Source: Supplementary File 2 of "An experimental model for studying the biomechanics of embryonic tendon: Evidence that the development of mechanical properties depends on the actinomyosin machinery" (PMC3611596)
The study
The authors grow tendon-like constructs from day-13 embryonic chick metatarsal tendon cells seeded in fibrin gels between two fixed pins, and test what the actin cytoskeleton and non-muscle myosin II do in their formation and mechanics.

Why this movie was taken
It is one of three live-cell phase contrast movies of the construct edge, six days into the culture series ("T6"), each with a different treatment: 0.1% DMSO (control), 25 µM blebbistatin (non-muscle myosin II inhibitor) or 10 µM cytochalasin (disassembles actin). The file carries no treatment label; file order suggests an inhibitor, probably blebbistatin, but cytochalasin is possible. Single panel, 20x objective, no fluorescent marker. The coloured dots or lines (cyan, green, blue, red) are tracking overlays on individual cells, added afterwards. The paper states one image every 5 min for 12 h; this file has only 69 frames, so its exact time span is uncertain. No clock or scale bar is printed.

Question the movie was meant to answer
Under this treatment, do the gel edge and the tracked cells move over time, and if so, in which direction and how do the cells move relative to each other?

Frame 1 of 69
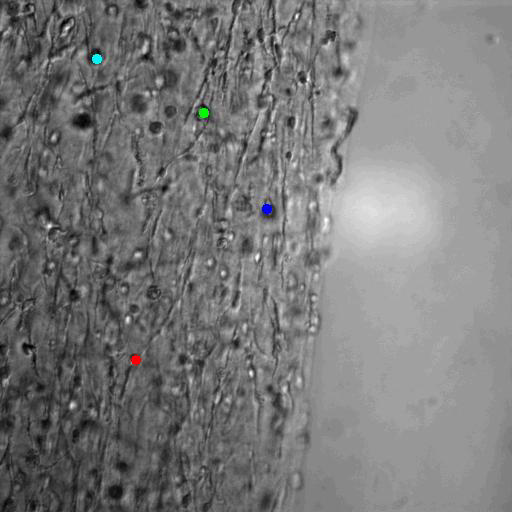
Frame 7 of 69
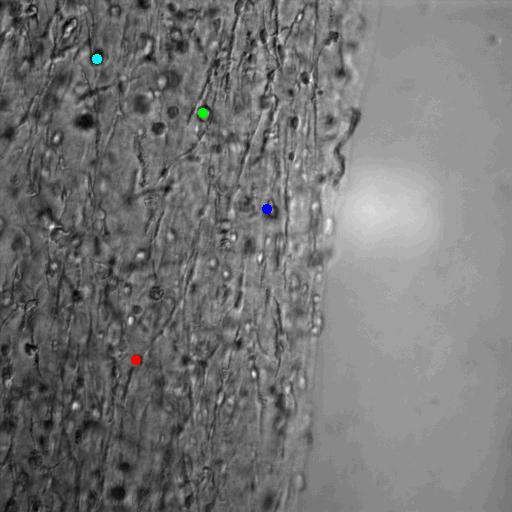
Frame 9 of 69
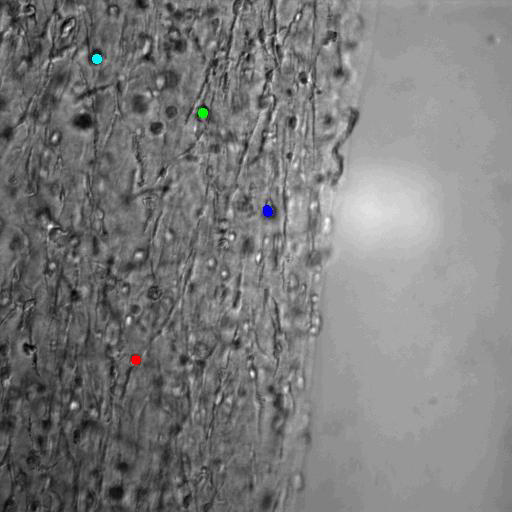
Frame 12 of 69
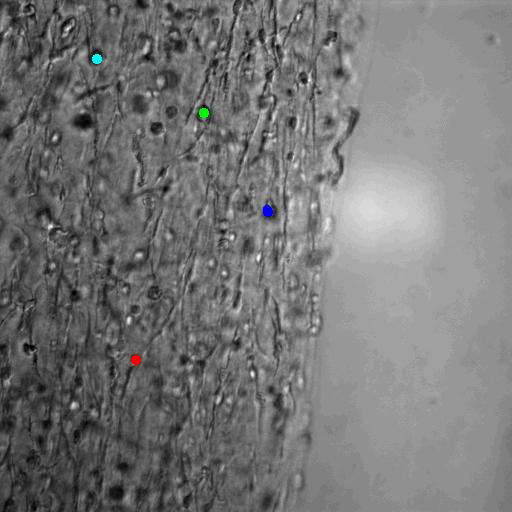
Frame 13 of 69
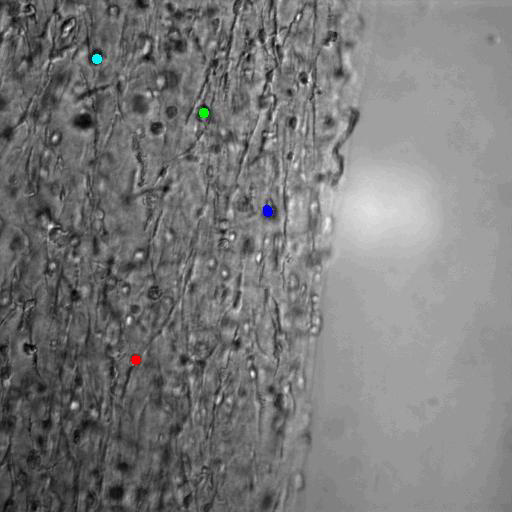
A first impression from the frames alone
The construct edge creeps slowly outward and never contracts. Seen and compared in the notes: cells at the margin end up about a fifth of a rounded cell's width further out, mid-depth cells less, and the deepest cells barely at all. The deep cells and a speck in the medium stay nearly fixed relative to each other, so stage drift alone does not explain the gradient. Known: actomyosin pull should narrow a pinned gel sideways. Inference: cell tension is weak or lost, and stored sideways strain is being recovered against adhesions and matrix. The small size suggests that most of the narrowing reached by this stage is locked into the matrix. Tilt or thickness change could add to the apparent shift.

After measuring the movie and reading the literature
Drug-treated gel edge creeps slightly outward
In two movies of tendon-like gels whose cells were stopped from pulling by drugs, the gel edge crept outward by a micrometre or two relative to the deeper gel, while in the one untreated gel it moved strongly inward.

Tendon cells in a pinned fibrin gel normally pull its free edge inward. This movie shows what happens when they cannot. The tests that would settle the cause (a cell-free gel, z-stacks, the first minutes of drug, washout, repeat constructs) are not available, so only the movement is established.

Figure 12 identifies the movie as cytochalasin, not blebbistatin. Figures 1 and 12 place it six days before full contraction, about one day after seeding.

The first reader's observation holds. The whole field jitters with the stage by as much as the effect, but equally at all depths. Relative to deep tissue, 43 of 44 margin patches end further out, by a median 1.7 px (about 1.4 µm); the outermost reach 2.4 px, and the shift fades inward. The rise is steady, with no inward phase. A speck in the medium leaves deep tissue nearly still, within 0.4 px. The gel widens 0.6% across the edge and not along it, so magnification is not the cause. A null warp gives zero.

Under blebbistatin 45 of 45 margin patches do the same, by 1.6 px, although no reliable fixed speck was found there. With DMSO, 33 of 33 near-edge patches move inward, and 54 of 54 do so relative to deeper tissue. That is two of two inhibitor movies and none of one control, one construct each.

Focus is the main technical worry. Margin sharpness changes by 5% in both inhibitor movies and tracks the advance before detrending. But it falls in one and rises in the other while both edges go outward, and a patch's own focus change does not predict its motion. Tilt is unlikely, not excluded.

Why the gel spreads is untested. Recovery of strain the cells had put in is the likeliest reading, about 45%: cytochalasin D slightly relaxes anchored collagen matrices (PMC6650198). There it took an hour; here the cytochalasin edge does not slow, though the blebbistatin edge does. Swelling, sagging or softening of fibrin, unopposed by cells, is a close rival. The reader's claim that most narrowing is already locked in is not supported, because this gel had barely narrowed.

The paper reports that contraction was abolished and that the cells 'were static'. It does not report the creep. Re-expansion of gels after actin disruption is known, so what remains new is small: a slow, depth-graded, sideways creep in young fibrin constructs, alike under two drugs.

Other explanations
Shares of the same 100% as the 45% above.
1. Cell-independent spreading (swelling, sagging, fibrinolytic softening) unmasked when pull stops: about 30%. FOR: constant rate under cytochalasin; gradient steepest at the free margin; very young gel. AGAINST: slows under blebbistatin; no direct evidence. Cell-free control missing.
2. Apparent shift from margin tilt, focus or thickness change: about 12%. FOR: margin focus changes relative to deep tissue in both inhibitor movies (main -5% against -1%; mmc3 +5% against -2%); raw correlation with advance -0.60 and +0.60; detrended +0.33 and -0.44; sharper patches sit slightly further out (r=0.24). AGAINST: focus changes have opposite signs but motion is outward in both; a patch's own focus change does not predict its extra motion (r=-0.07 and -0.13); margin patches with under 3% focus change move as much (1.73 and 1.48 px, but only n=6 each); the advance starts while sharpness is flat.
3. Cell rounding or volume gain under drug: about 10%. Not tested.
4. Outward crawling of cells: about 2%. AGAINST: the field is smooth, and actin is disrupted.
5. Magnification change, stage drift or tracking bias: about 1% together. AGAINST: no along-edge expansion, gradient survives registration, synthetic null 0.00.

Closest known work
PMC6650198 (opened, passages), nearest: anchored fibroblast collagen matrices; cytochalasin D on day 3 slightly raised matrix height within 1 h, did not restore the initial size, and washout let compaction resume. Same: actin disruption lets a compacted anchored gel re-expand a little. Differs: collagen, height rather than lateral edge, fast, and no blebbistatin in the passages read. Left as new: a lateral, depth-graded, slow outward creep in a young fibrin tendon construct, similar under two drugs. It cites Guidry and Grinnell 1985 and Mochitate 1991 on stress relaxation of contracted collagen gels; not opened.
PMC6498124 (opened, passages): scaffolds relaxed to original shape on decellularization after 3 or 7 days, but kept some contraction after 14. Same: matrix recoil when cell force is removed. Differs: detergent, other scaffold.
PMC3611596 (source, opened): cites Wille 2006 on cell and matrix force with cytochalasin D; that paper not opened.

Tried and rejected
Magnification change, stage drift and tracker bias: rejected. Focus as driver: weakened, not excluded. Fast exponential recoil within the filmed interval: no better than a line in the main movie, but better than a line in mmc3.
Measurements that went against or gave nothing: in mmc3, medium patches gave no trustworthy fixed reference. One, well correlated (0.87 or more), drifted so that the edge appeared 4.5 px inward relative to it; as deep tissue appeared 6.3 px inward too, it is read as loose debris. A second tracked poorly, and the third, which shows the edge outward, may be margin texture. mmc3 is therefore relative to deep tissue only. In the main movie 1 of 44 margin patches and 6 of 62 at 180-260 px did not move outward, and the middle third moved least. First whole-grid fits included medium points and were discarded.

